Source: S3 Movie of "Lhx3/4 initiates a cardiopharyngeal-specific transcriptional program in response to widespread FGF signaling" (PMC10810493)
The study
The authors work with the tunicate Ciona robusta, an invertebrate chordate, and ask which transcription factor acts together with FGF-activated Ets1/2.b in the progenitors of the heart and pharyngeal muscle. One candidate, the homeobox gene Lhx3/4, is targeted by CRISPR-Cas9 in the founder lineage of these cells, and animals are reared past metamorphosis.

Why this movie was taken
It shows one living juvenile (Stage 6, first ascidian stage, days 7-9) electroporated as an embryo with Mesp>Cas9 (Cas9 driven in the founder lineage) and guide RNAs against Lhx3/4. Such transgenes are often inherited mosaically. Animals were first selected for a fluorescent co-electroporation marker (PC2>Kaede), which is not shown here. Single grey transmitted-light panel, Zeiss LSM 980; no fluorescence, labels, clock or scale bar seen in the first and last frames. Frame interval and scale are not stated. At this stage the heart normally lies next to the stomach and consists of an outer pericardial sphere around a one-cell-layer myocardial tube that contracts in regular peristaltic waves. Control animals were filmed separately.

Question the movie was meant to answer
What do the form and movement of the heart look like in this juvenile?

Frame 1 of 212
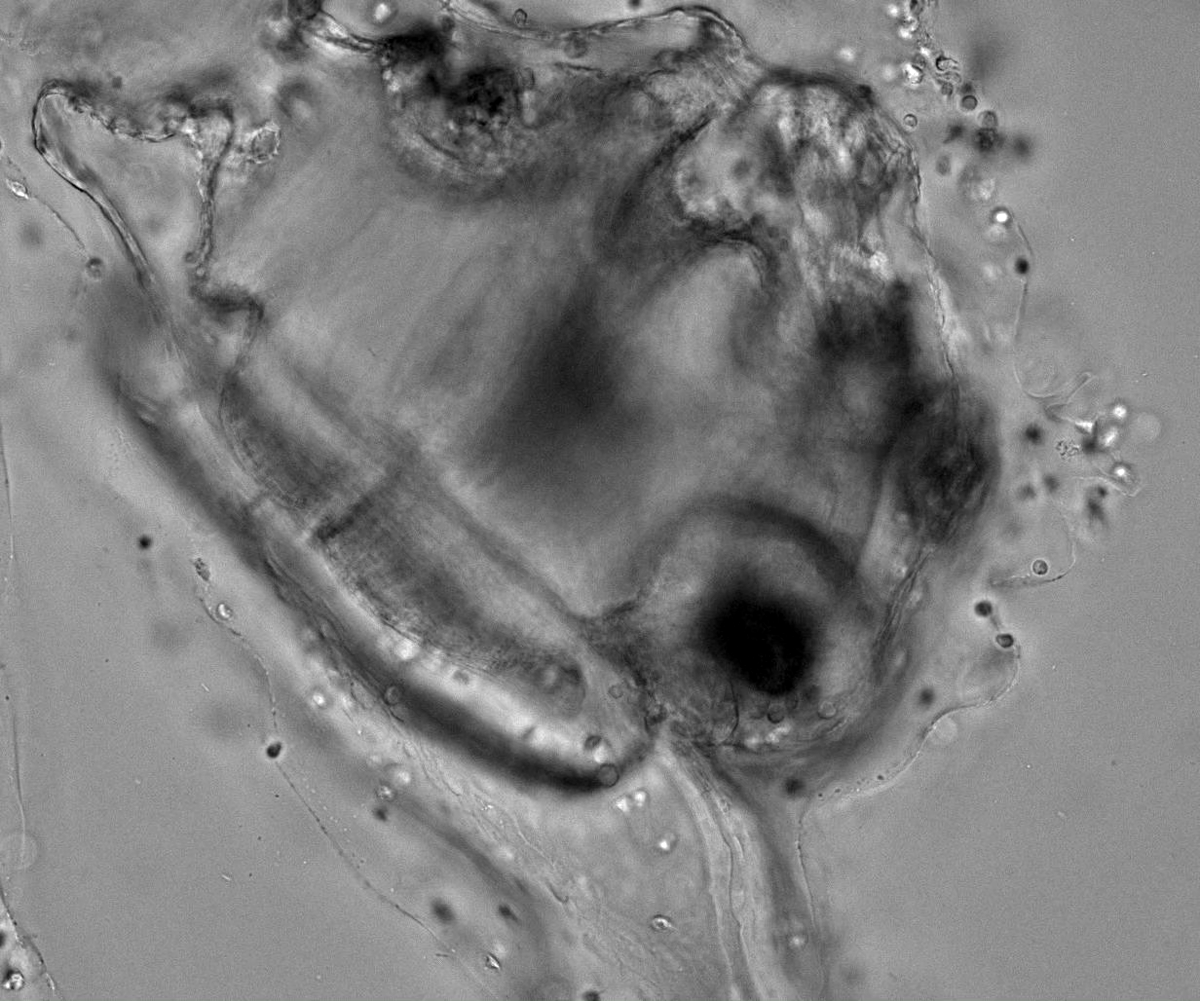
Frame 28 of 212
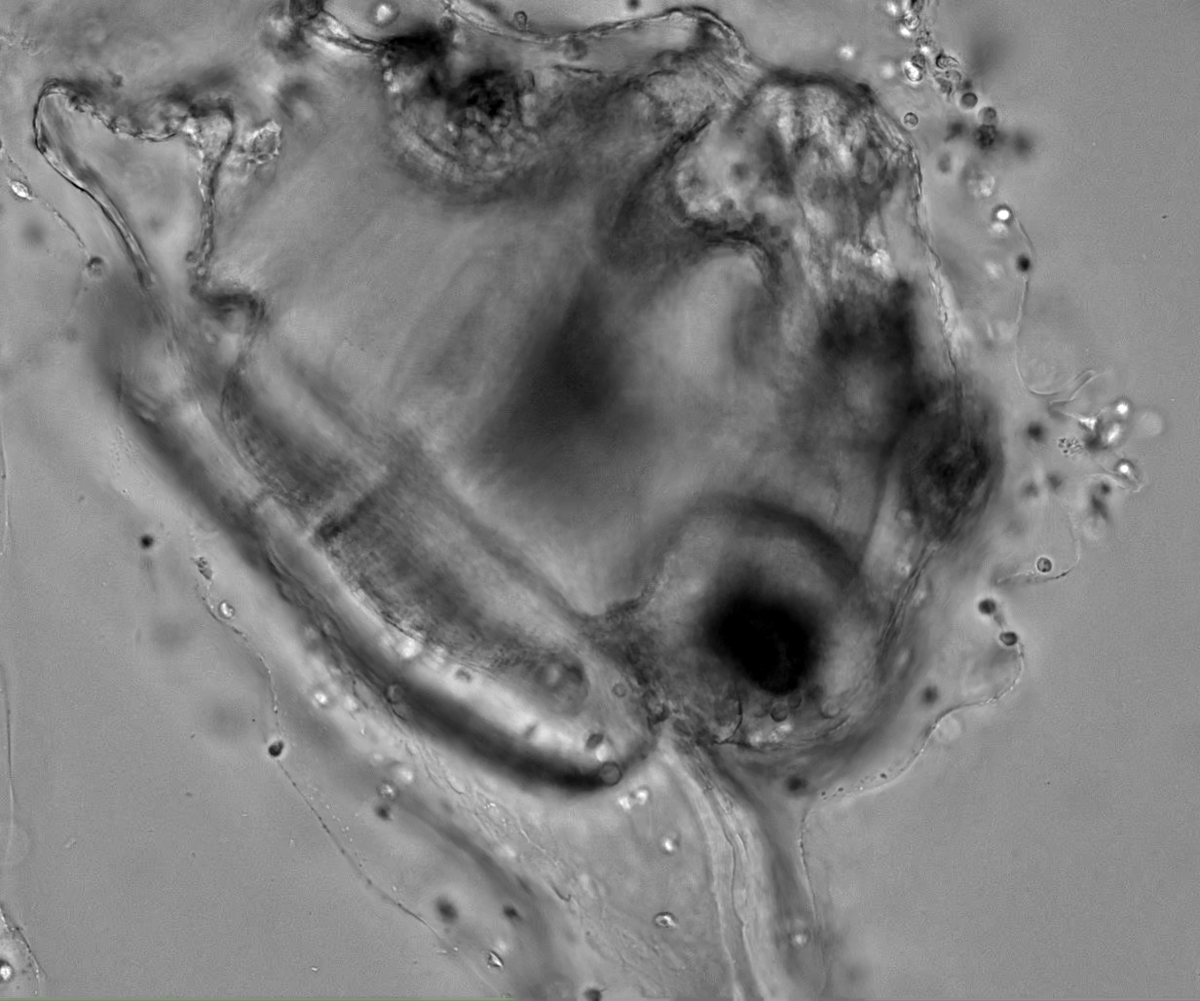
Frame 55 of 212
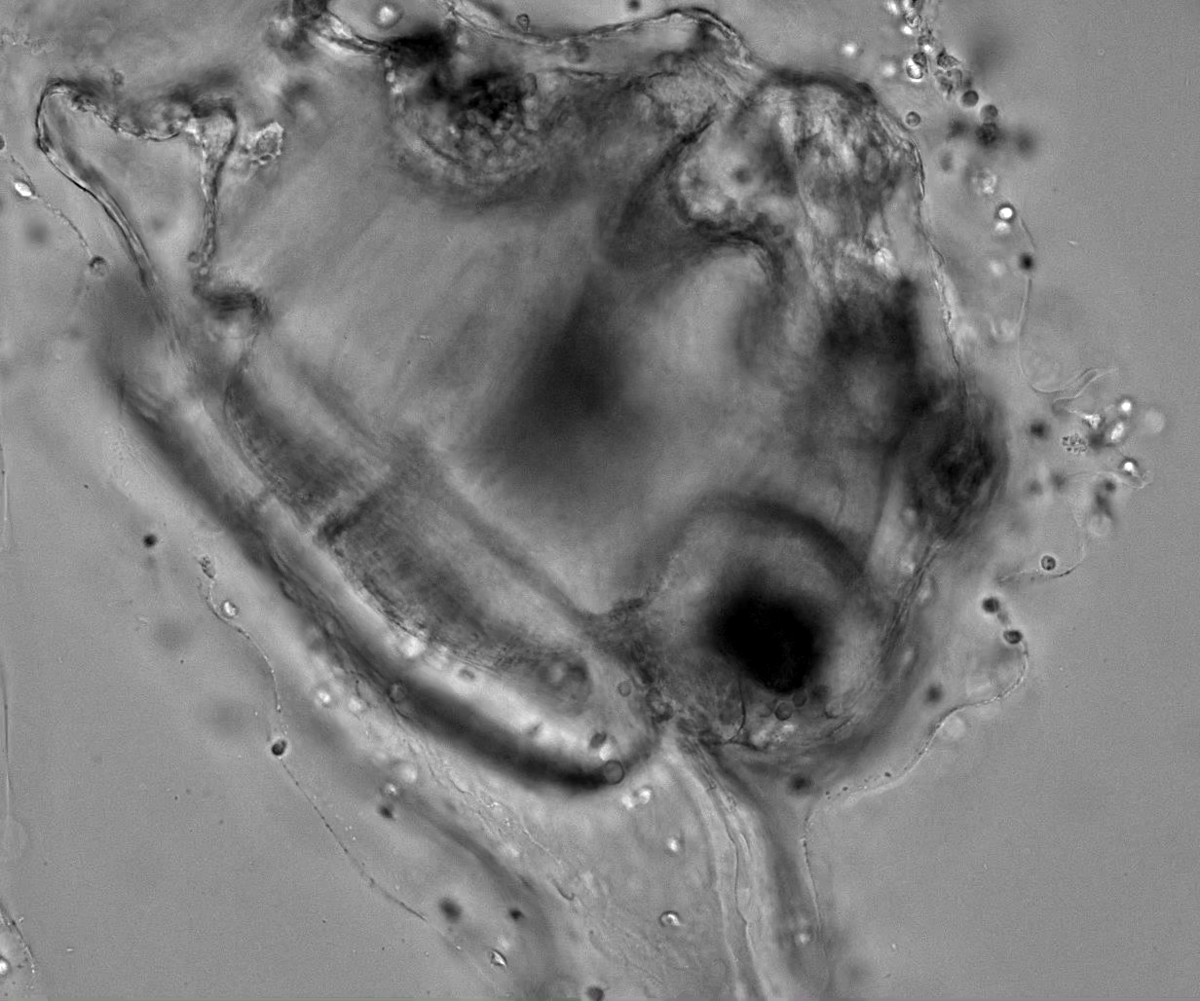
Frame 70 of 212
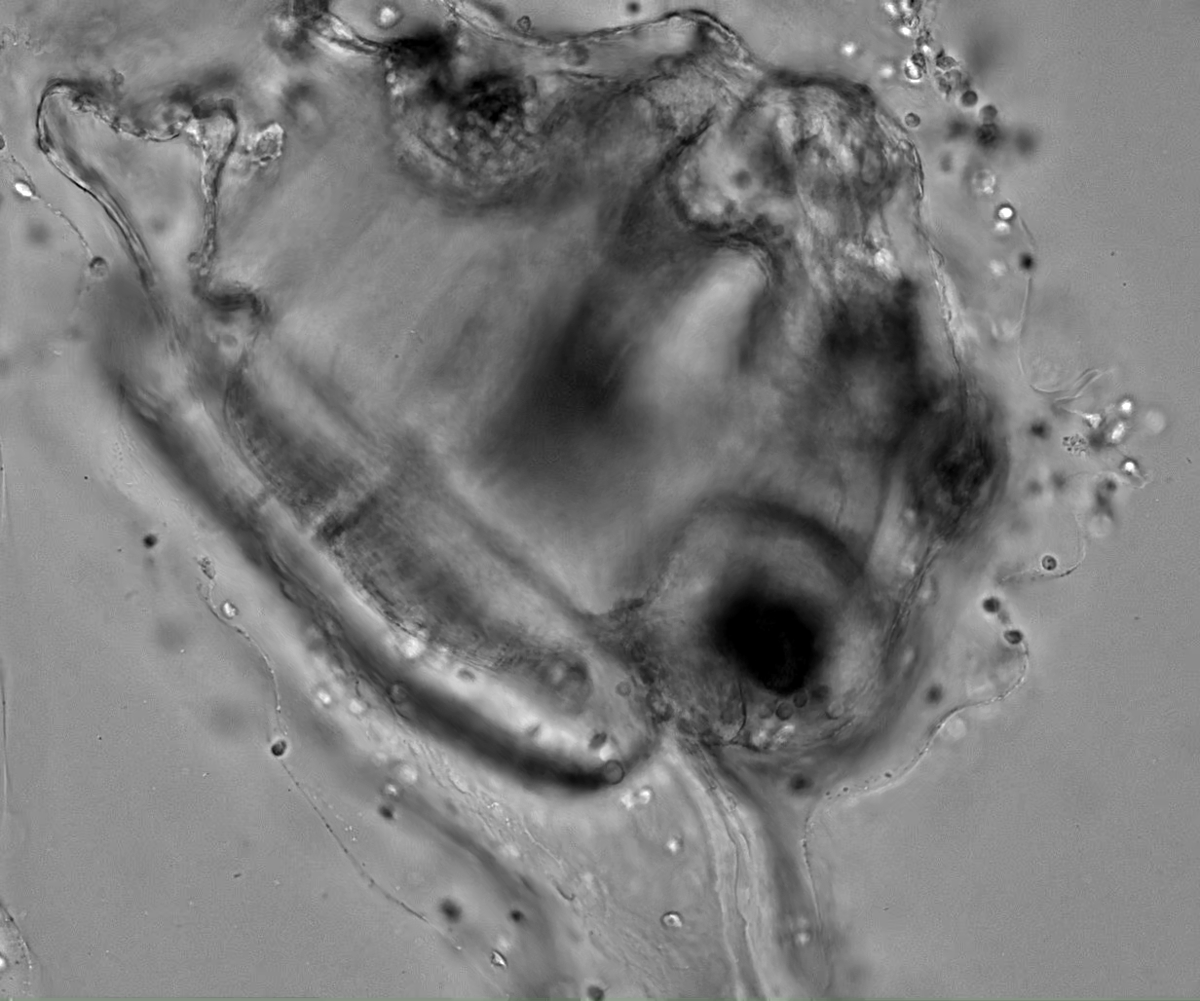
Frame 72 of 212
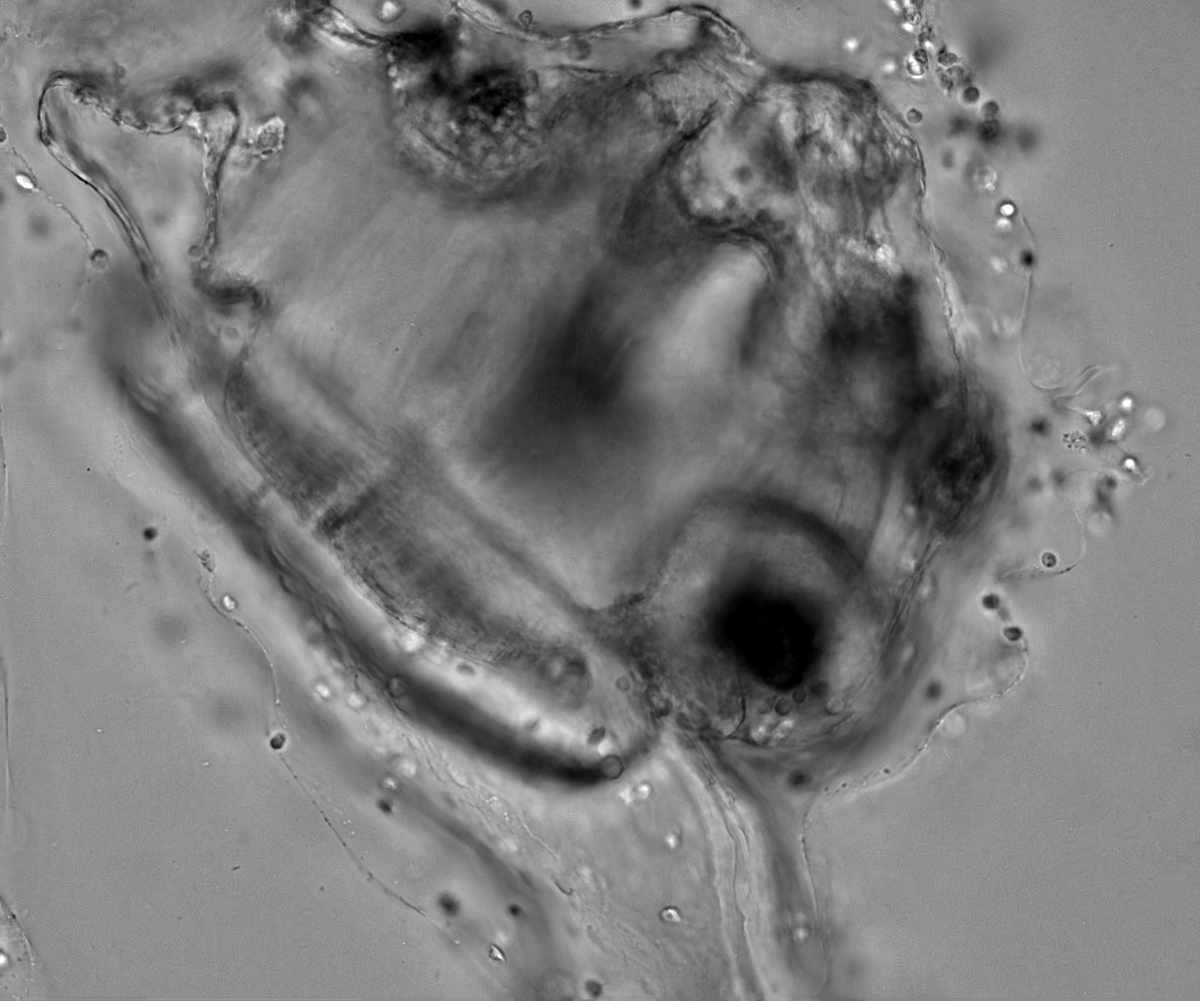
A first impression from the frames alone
The heart rudiment twitches without a resolved tube, travelling constriction or visible blood transport. Seen: about 22 brief twitches recorded in the notes. Each draws the base of a granular patch slightly toward the stomach, and no open lumen is seen emptying and refilling. Probable hemocytes beneath the endostyle and at the stomach base keep their neighbours. Established: the normal heart at this stage is a one-cell-layer tube with regular peristalsis inside a pericardial sphere. Inference: contractile differentiation has been at least partly separated from tube formation or coordinated pumping after Lhx3/4 targeting, either because some cells escaped editing or because Lhx3/4 acts on cell number or organisation. Out-of-focus heart tissue remains possible.

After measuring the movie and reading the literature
Small malformed sea-squirt heart twitches without visible tube
In this one young sea squirt given CRISPR reagents against Lhx3/4, a small patch where the heart should be gives at least 16 brief, irregular twitches and shows no pumping tube in focus, which is the disorganised-heart defect that the authors themselves report for this movie.

What this movie cannot tell comes first. There is one focal plane, no clock, no genotype and no marker, so why the heart is malformed is untested. Two of the reader's details also lack support: movement toward the stomach, since flow vectors are near noise and change sign, and absence of a travelling wave, since the parts of the patch peak within about one frame of each other in mixed order. Lack of blood transport is only suggested.

A normal juvenile heart is a beating tube in a pericardial sac. In the control (S1) an open chamber contracts strongly at about frames 4, 31, 80 and 127. In another Lhx3/4 animal (S2) the sac looks empty, and over a 38-frame window its trace only follows a reference region.

The S3 animal, one of one, lies between. At the heart position, between endostyle tip and stomach base, a compact patch twitches at least 16 times; weaker early peaks could bring this near the reader's 22. The patch is real: its two separate halves move together (r 0.84, against at most 0.29 for shifted traces), while five other regions do not follow (r 0.00-0.09). It is the only such domain in the frame. Its relative excursion is small, peak to median 2.35 against 12.2 in the control, and no chamber is seen to empty.

Ten nearby cells keep their places. But automatic tracking found none moving near the control heart either. A rest-to-rest image test does detect the control's blood stream changing across beats; in S3 six of seven regions show no such change and one shows a small change. Some control cells also stay still. Pumping in another plane is therefore not excluded.

The best explanation is a small, disorganised myocardium after partial loss of Lhx3/4 in the founder cells. That cells in this animal twitch without a resolved tube is seen. Mosaic editing is inferred, and a role for Lhx3/4 that separates contractility from tube formation is not shown.

The authors already say this: 'abnormal peristalsis due to severe disruption of myocardial tube morphology' in the S3 legend, reduced size and disorganised myocardium in the text, and a similar heart in Fig 3M, labelled 'Myo?'. The nearest other paper opened, PMC12247680, describes beating cells restricted to a small rudiment after tachykinin knockdown. What is left is rhythm: runs of beats with two pauses of about 25 frames. In one animal without a clock this is only a lead.

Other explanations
1. A fuller heart lies out of focus or behind the opaque stomach. For: one plane, different tilt from S1/S2, and the cell-transport test cannot exclude pumping. Against: one beat-locked domain only, amplitude far below S1, authors scored it abnormal. About 0.2 as main cause.
2. Ill health or background variation. For: 13% of controls abnormal, mostly slow peristalsis; contracted animal. Against: 44% of Lhx3/4 animals, p = .0041. About 0.15; may coexist.
3. Lhx3/4 needed directly for tube organisation or conduction. Movie cannot test it. Against: earlier blocked migration and lost Hand.r. About 0.1.
4. Drift or compression. Against: independent halves r 0.84, reference regions 0.00-0.09. Below 0.02.
5. Gut or body-wall twitch. Against: same test and heart position. About 0.05.

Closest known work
PMC10810493 (source; opened, passages and Fig 3): same movie, same defect, same explanation. Left over: beat timing only.
PMC12247680 (opened, passages; its journal version PMC13078634 not opened): nearest other work. Tachykinin-knockdown Ciona juveniles have nearly hollow pericardial cavities where beating myocardial cells are absent or restricted to a small rudiment, with mosaic uptake given for partial penetrance. Same: beating rudiment without normal myocardium. Differs: gene and step, hearts not markedly smaller.
PMC5023151 (opened, passages): review citing Davidson 2005 on uncoupling heart specification and migration, and bilateral rudimentary hearts. The 2005 paper was not found or read.
PMC5526266 (opened, keyword search empty): not informative.

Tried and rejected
Phase-correlation tracking failed on a software argument. Spectrum: no single stable rate. Flow direction: near noise, inconsistent. Travelling or reversing wave: sub-frame, mixed sign. Control cell tracker: weak, one match fell to 0.72 and others stayed. Automatic cell tracks: failed as a positive control, since moving tracks in the control lay around x 390-440, y 345-443, not by the heart. Image-correlation transport test: control stream responds, S3 mostly not, but one region goes the other way. Rate comparison with S1 (27-50 v 5-28 frames): not used, frame interval unstated. Second heart in the frame: none beat-locked.

